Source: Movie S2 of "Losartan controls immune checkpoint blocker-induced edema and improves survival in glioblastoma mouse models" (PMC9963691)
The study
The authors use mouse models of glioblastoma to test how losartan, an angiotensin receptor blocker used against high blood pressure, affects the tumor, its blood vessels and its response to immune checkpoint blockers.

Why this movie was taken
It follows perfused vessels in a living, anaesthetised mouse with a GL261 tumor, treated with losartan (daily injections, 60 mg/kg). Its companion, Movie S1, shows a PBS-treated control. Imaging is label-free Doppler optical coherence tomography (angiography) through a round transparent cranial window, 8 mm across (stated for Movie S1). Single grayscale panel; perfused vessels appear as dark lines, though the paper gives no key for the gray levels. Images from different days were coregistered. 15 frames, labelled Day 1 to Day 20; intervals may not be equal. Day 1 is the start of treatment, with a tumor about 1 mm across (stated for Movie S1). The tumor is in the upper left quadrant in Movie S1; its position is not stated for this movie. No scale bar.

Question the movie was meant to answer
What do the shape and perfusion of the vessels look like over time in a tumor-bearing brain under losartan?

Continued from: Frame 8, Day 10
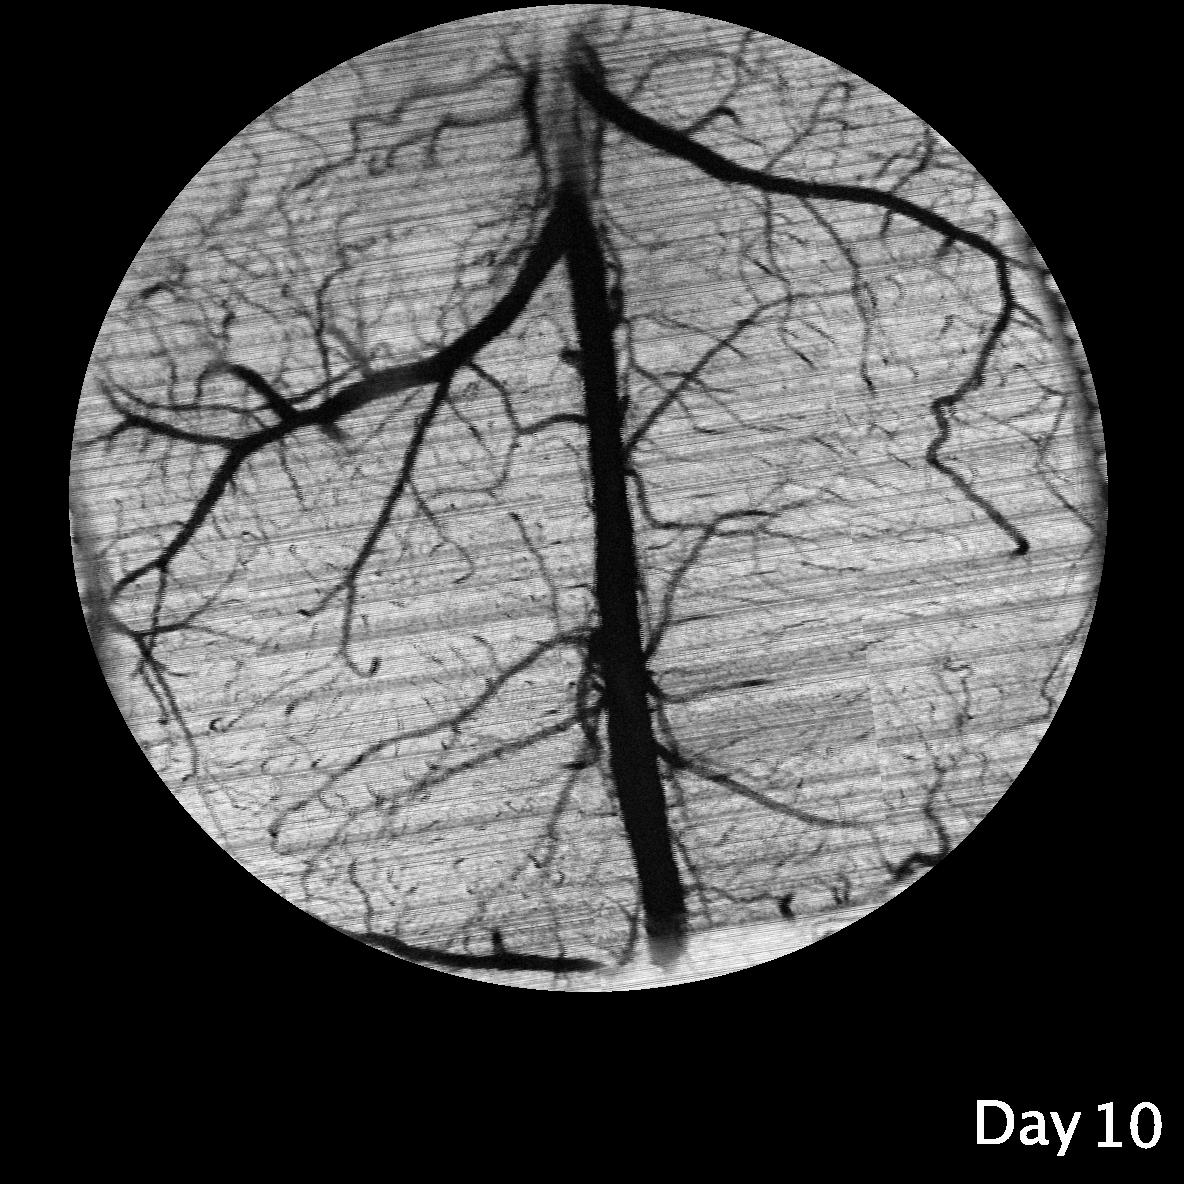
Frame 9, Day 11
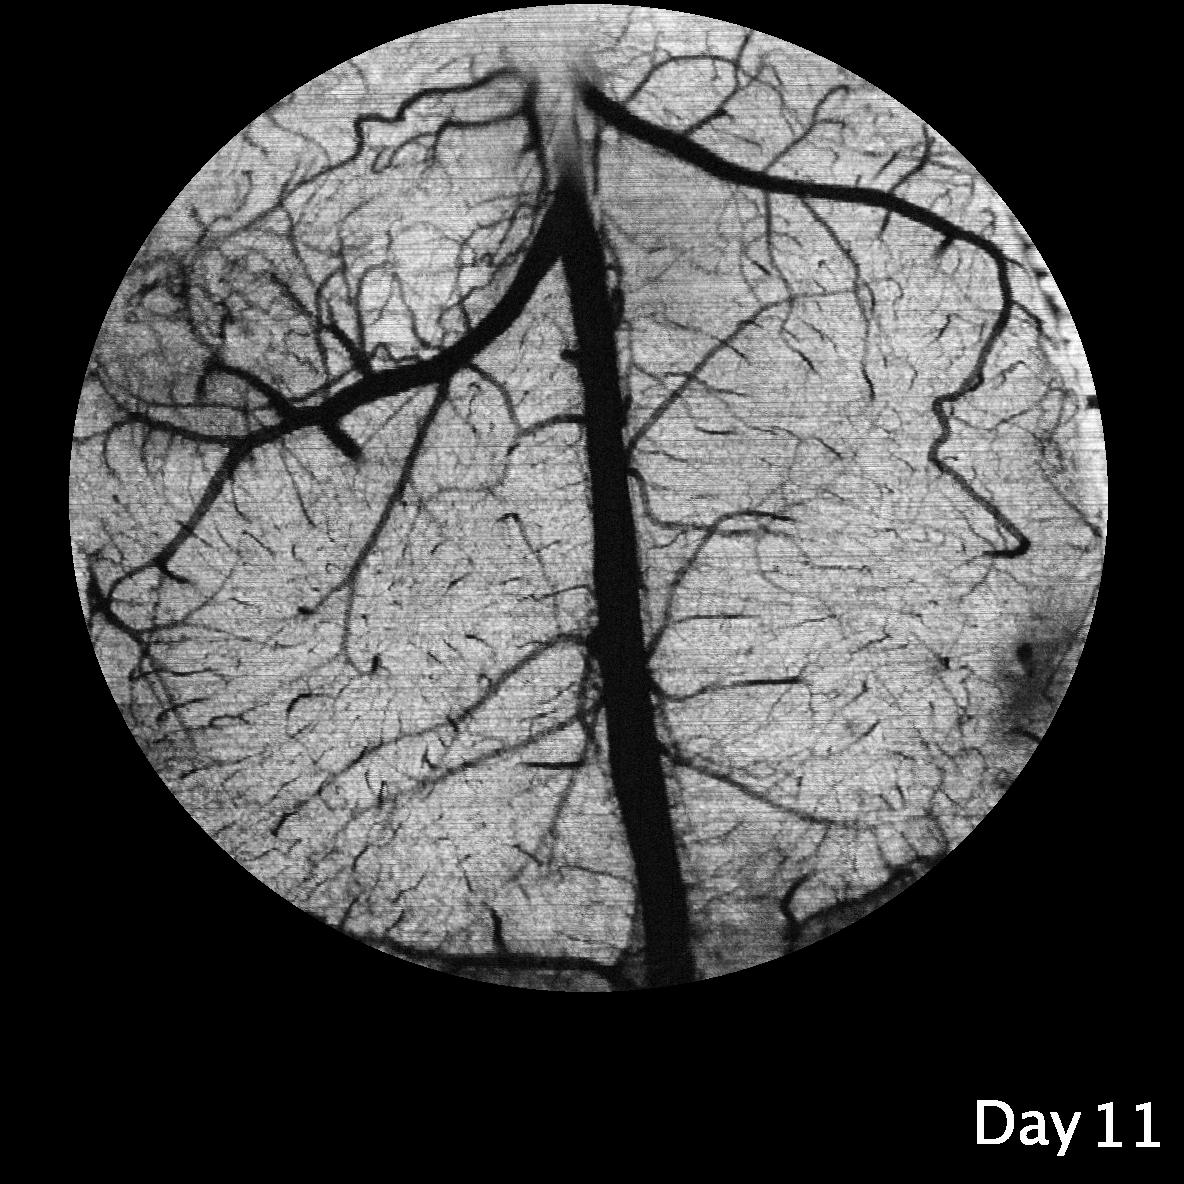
The caudal branch of the large vein has become a substantial vessel in one day's image. It is now thick and dark and reaches nearly halfway to the neighbouring tributary, while the large vein itself stays dark and keeps its position. Part of this gain may be depth, because the sinus's caudal end and other deep features are also clearer today, but the branch has been lengthening since Day 6. It could be a growing or widening side outlet.

The tumor-like bed is perfused over a wider area than Day 10 could show, with dense, twisting vessels from the large vein out to the lateral edge of the rostral cortex. The rostral stump can again be followed upstream into the tangle, so this outlet had been hidden rather than lost. A haze darkens the bed, which deeper signal, leakage or swelling could produce. The winding vessel along the bed's rostral side is continuous to the midline, as it was early on, but with sharper bends; whether it feeds or drains the bed cannot be read.

Capillary segments return across both hemispheres, further evidence that their earlier fading was not lasting loss. The dark area in the opposite lateral cortex occupies the place it did on Day 2, so it is probably a depth-dependent feature rather than a second lesion.

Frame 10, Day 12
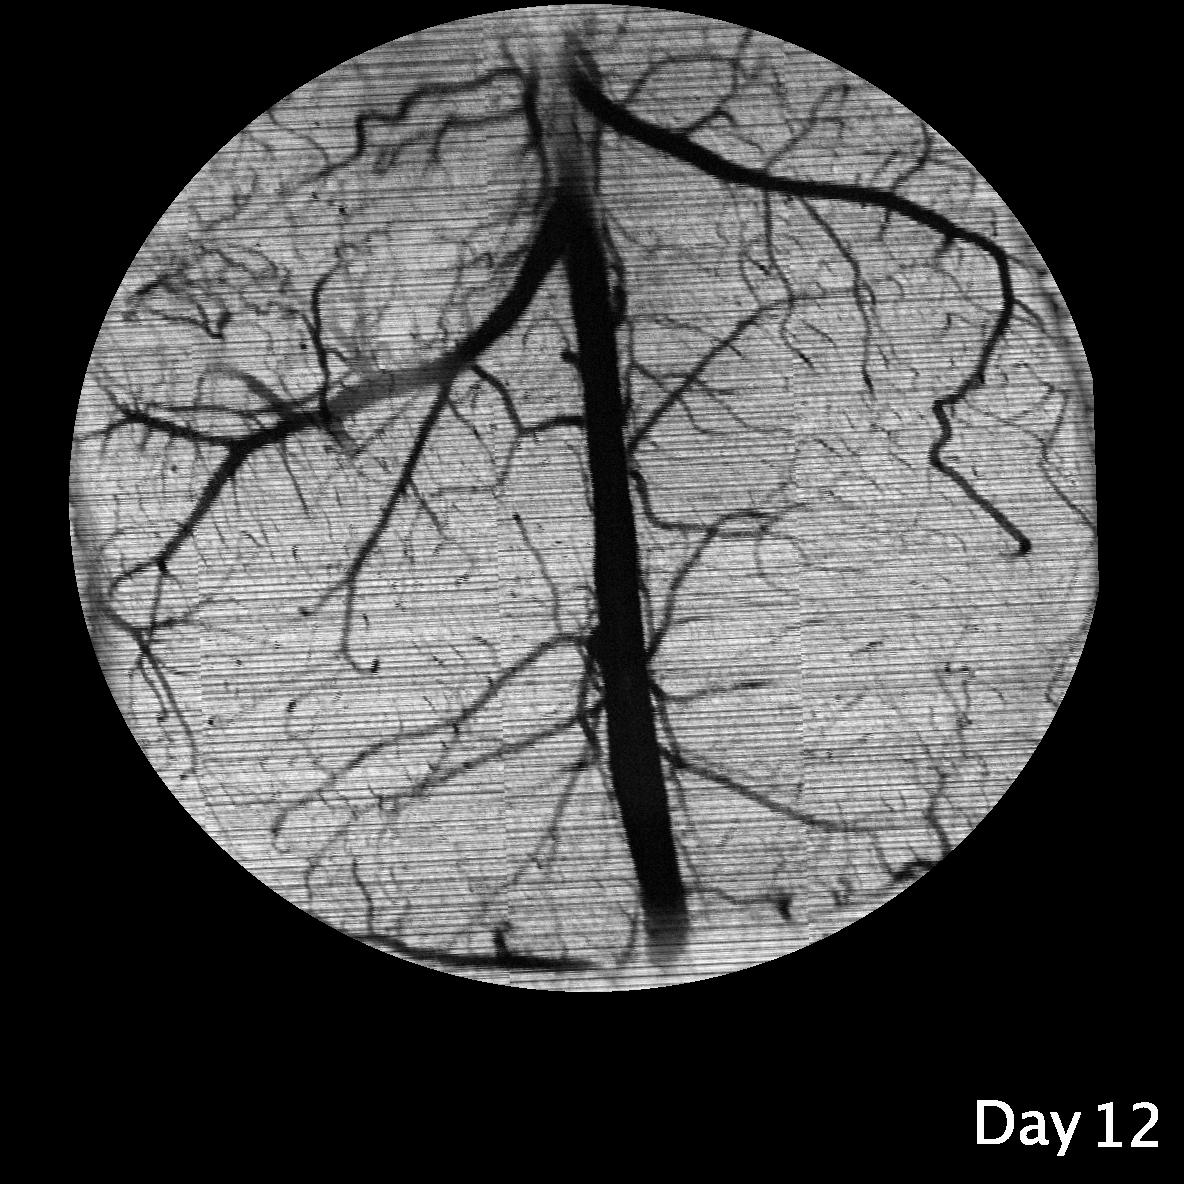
The large vein beside the tumor-like bed still carries blood on Day 12, but it has paled along the stretch where the tangle drains, as on Day 8. The thick rostral stump and the caudal branch pale with it, while the vein stays dark on either side and keeps its width. A true stoppage should also disturb the upstream tributaries, yet these remain strong. The winding branch from the bed stays dark where it appears to cross in front of the vein and the root of the caudal branch, so it probably lies nearer the surface. A vein now lying deeper, or partly covered by tumor vessels, is therefore more likely than collapse, especially as the caudal end of the sinus fades too. Slower flow in that stretch cannot be excluded.

The bed remains partly perfused. Its lateral cluster still twists, and the winding branch is darker and more continuous than the day before. Fine vessels fade across both hemispheres under strong motion stripes, so pruning by losartan cannot be inferred. The dark area in the opposite lateral cortex has gone, further evidence against a second lesion.

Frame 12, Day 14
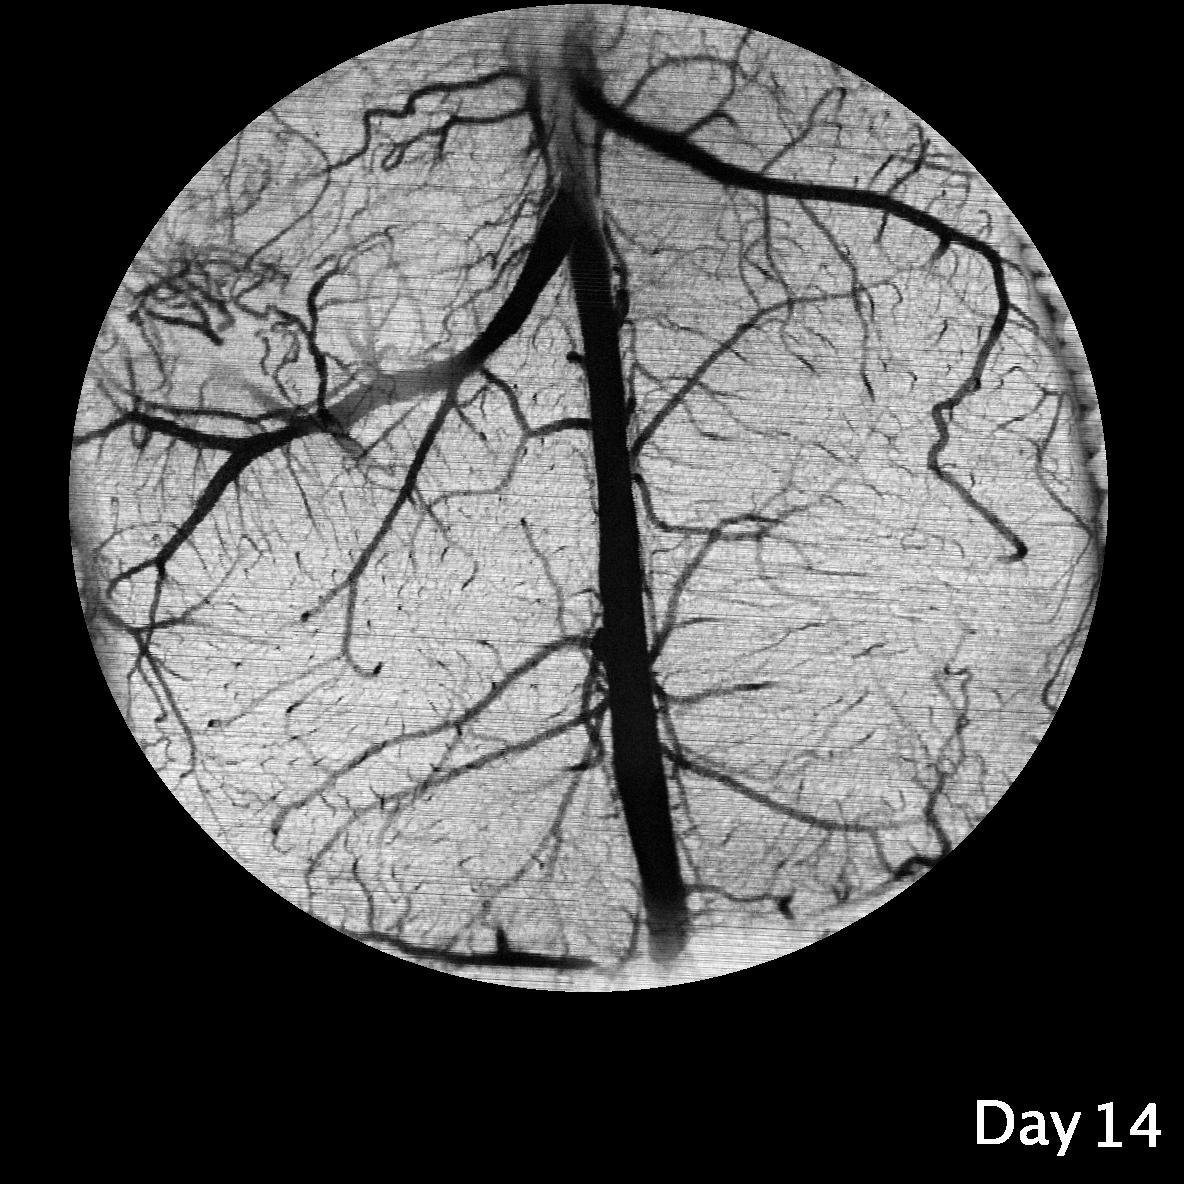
The tumor-like bed remains perfused and more visibly disordered two weeks into losartan, while surrounding cortex keeps its fine circulation. The lateral rostral cluster carries strong signal through tightly twisted vessels, and coils beside the winding branch are now distinct where it runs down to the large vein. Continued angiogenesis and dilation probably contribute, but capillaries reappear in both hemispheres as motion stripes weaken, so much of the two-day gain is restored detection. It again argues against widespread pruning.

The large vein stays pale along the stretch it shares with the tangle, now for three consecutive days, and the thick rostral stump has nearly faded out. Fine dark vessels cross in front of the pale stretch, so the vein probably lies beneath superficial vessels, where its signal is weaker. Upstream tributaries remain strong without obvious engorgement, so blood is probably still passing; locally slower flow remains possible.

The stretch toward the midline has moved caudally by roughly a third of its width since Day 12, while the opposite trunk vein has barely moved, so displacement by the tumor is probably continuing. The caudal branch stays pale, but fine vessels lead from its tip toward the neighbouring tributary, a possible route around the pale stretch. Collapse is not evident, but losartan's role cannot be separated here.

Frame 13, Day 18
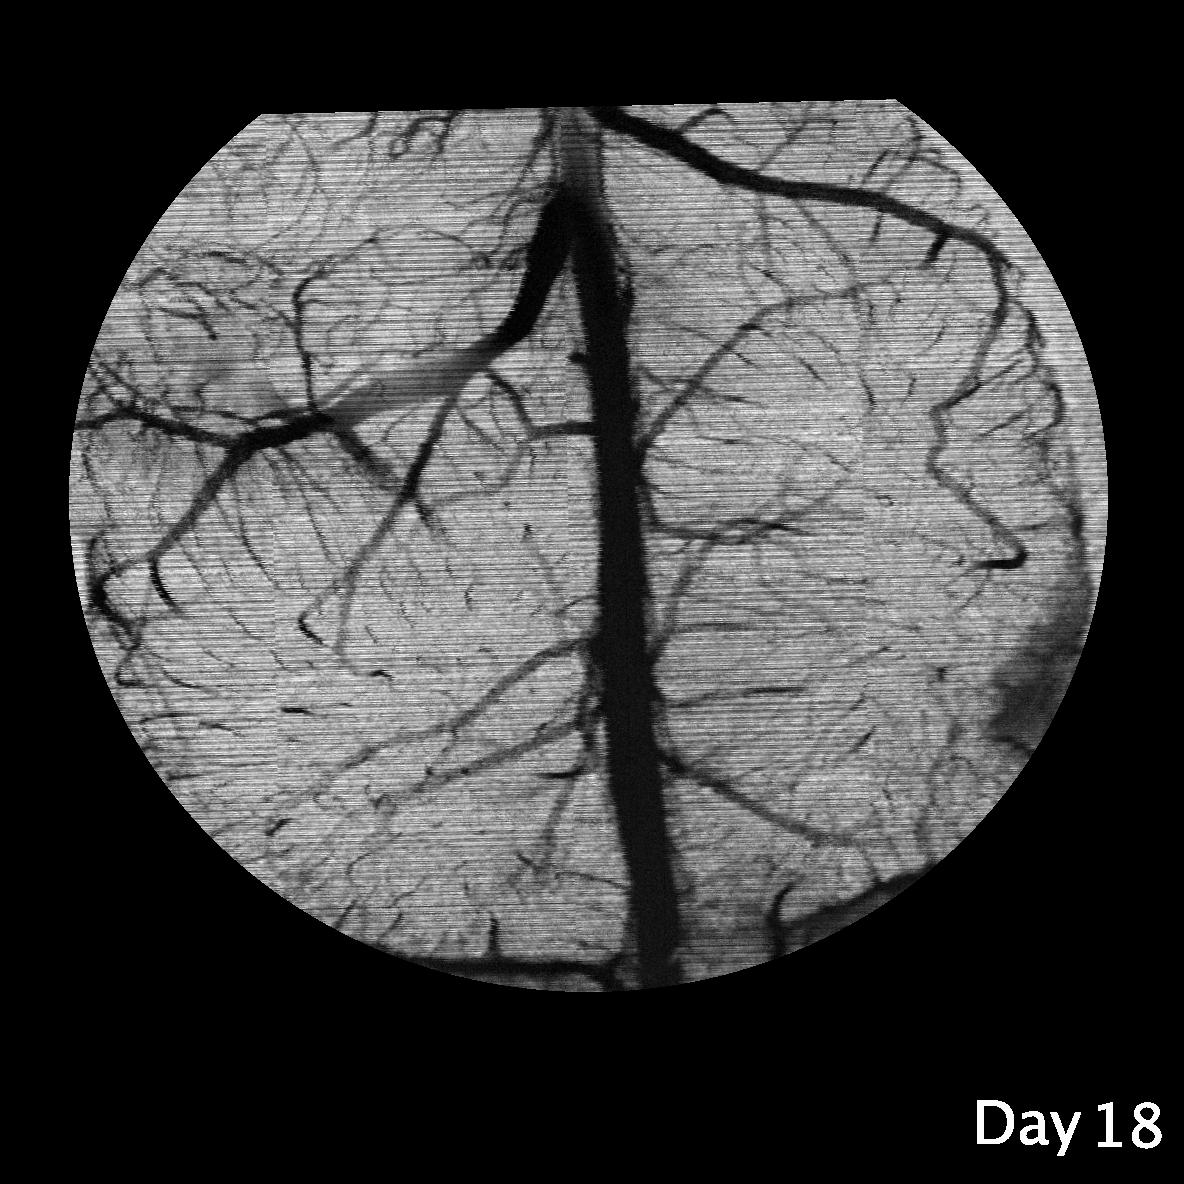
Blood from the tumor side now appears to have a detour around the pale stretch of the large vein. The caudal branch, which on Day 14 stopped short of the neighbouring caudal tributary, now runs almost to it as a thick vessel. The tributary is darkest where they meet, while its more peripheral part has weakened, as if blood were entering at the junction. This looks like a venous collateral, probably a small connection that widened as more flow entered it; in skin, veins also reroute around a blocked segment and small collaterals enlarge over days (PMC11021487). The branch was thick on Day 11, before the paling that has lasted since Day 12, so that paling alone did not start it.

Slowing or partial obstruction in the pale stretch is now more plausible. However, the tributary also fades as it approaches that stretch, so greater depth there may contribute. The stretch runs straighter, and its bend lies closer to the midline and farther caudal, consistent with pushing by the growing tumor. Fine vessels just caudal to the vein look longer and swept in parallel.

Coils in the tumor bed fade under strong motion stripes, so pruning is unproven, and the most rostral cortex is outside the image. The opposite cortex's lateral haze, with the transverse sinus visible again, probably reflects imaging depth. Losartan has not clearly prevented venous distortion.

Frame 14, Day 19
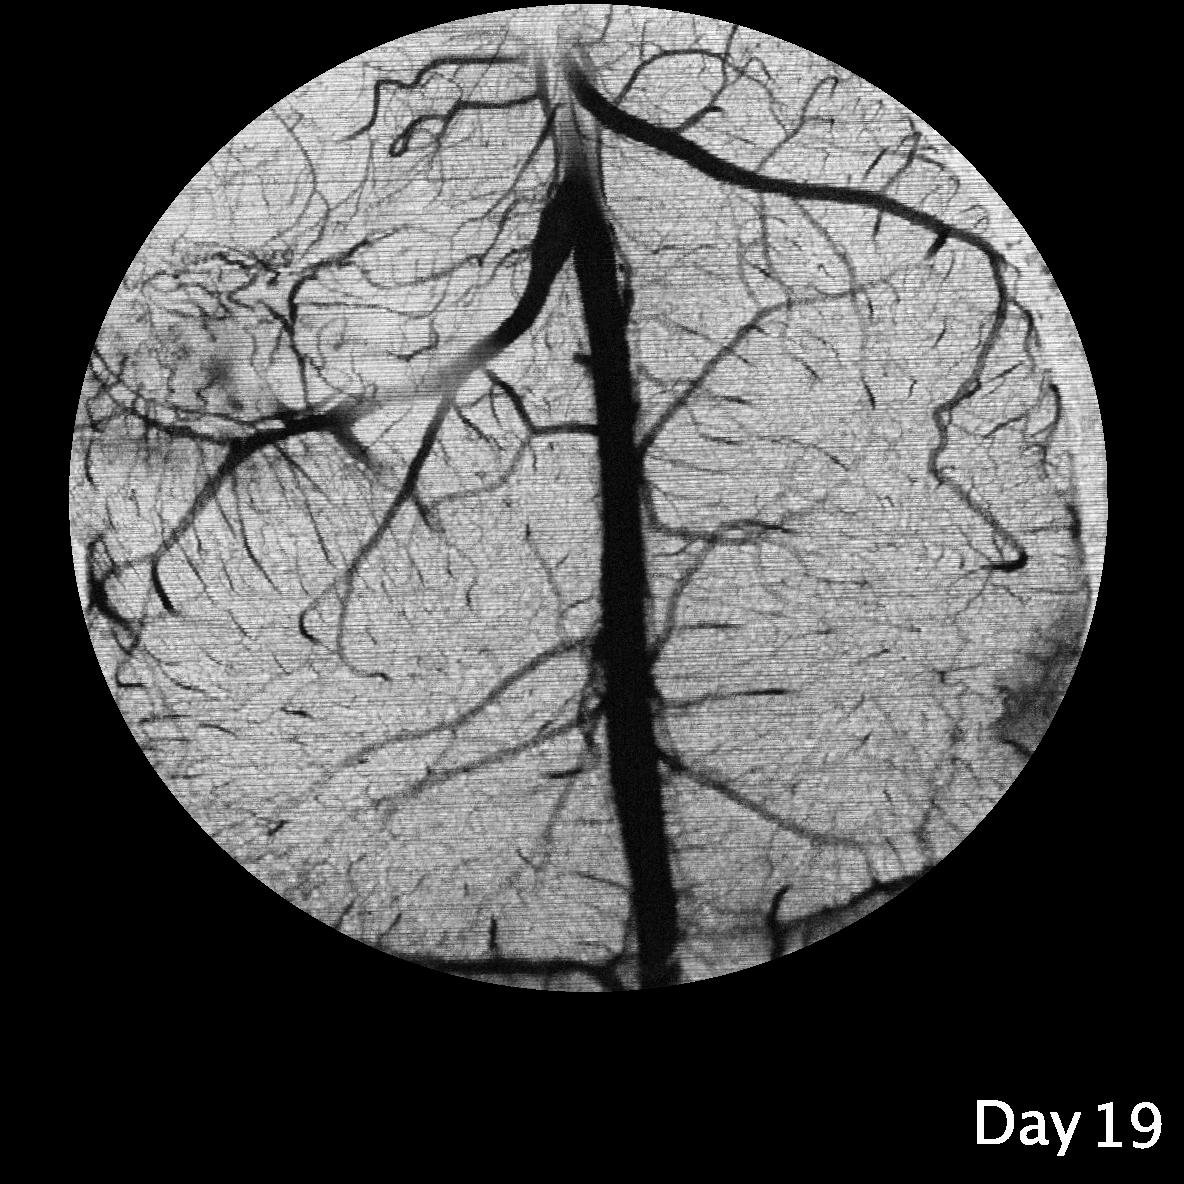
The main outlet beside the tumor is carrying less detectable flow, while the tumor bed itself stays perfused. The pale stretch of the large vein has faded further and looks narrower near the tangle, although weaker motion stripes have made fine vessels elsewhere clearer. The opposite trunk vein is still dark and the rostral sinus is no paler than on Day 18, so the fading is local. Slowed flow or partial compression by the growing tumor is therefore plausible; solid stress in glioblastoma is known to reduce blood flow (PMC12773780). Yet the last part of the neighbouring tributary fades with the vein, and fine vessels remain sharp in front of it, so the whole junction may also have sunk deeper.

The caudal branch now fades before clearly meeting this tributary, so the Day 18 detour is less certain; its flow may have dropped, or the junction may lie out of focus.

The coils along the bed's rostral edge are dense again, so their Day 18 fading was not pruning. The winding branch is darker, and its extensions reach toward the midline past the pale stretch, where they could offer another outlet if blood runs that way. Losartan has not visibly normalized this bed.

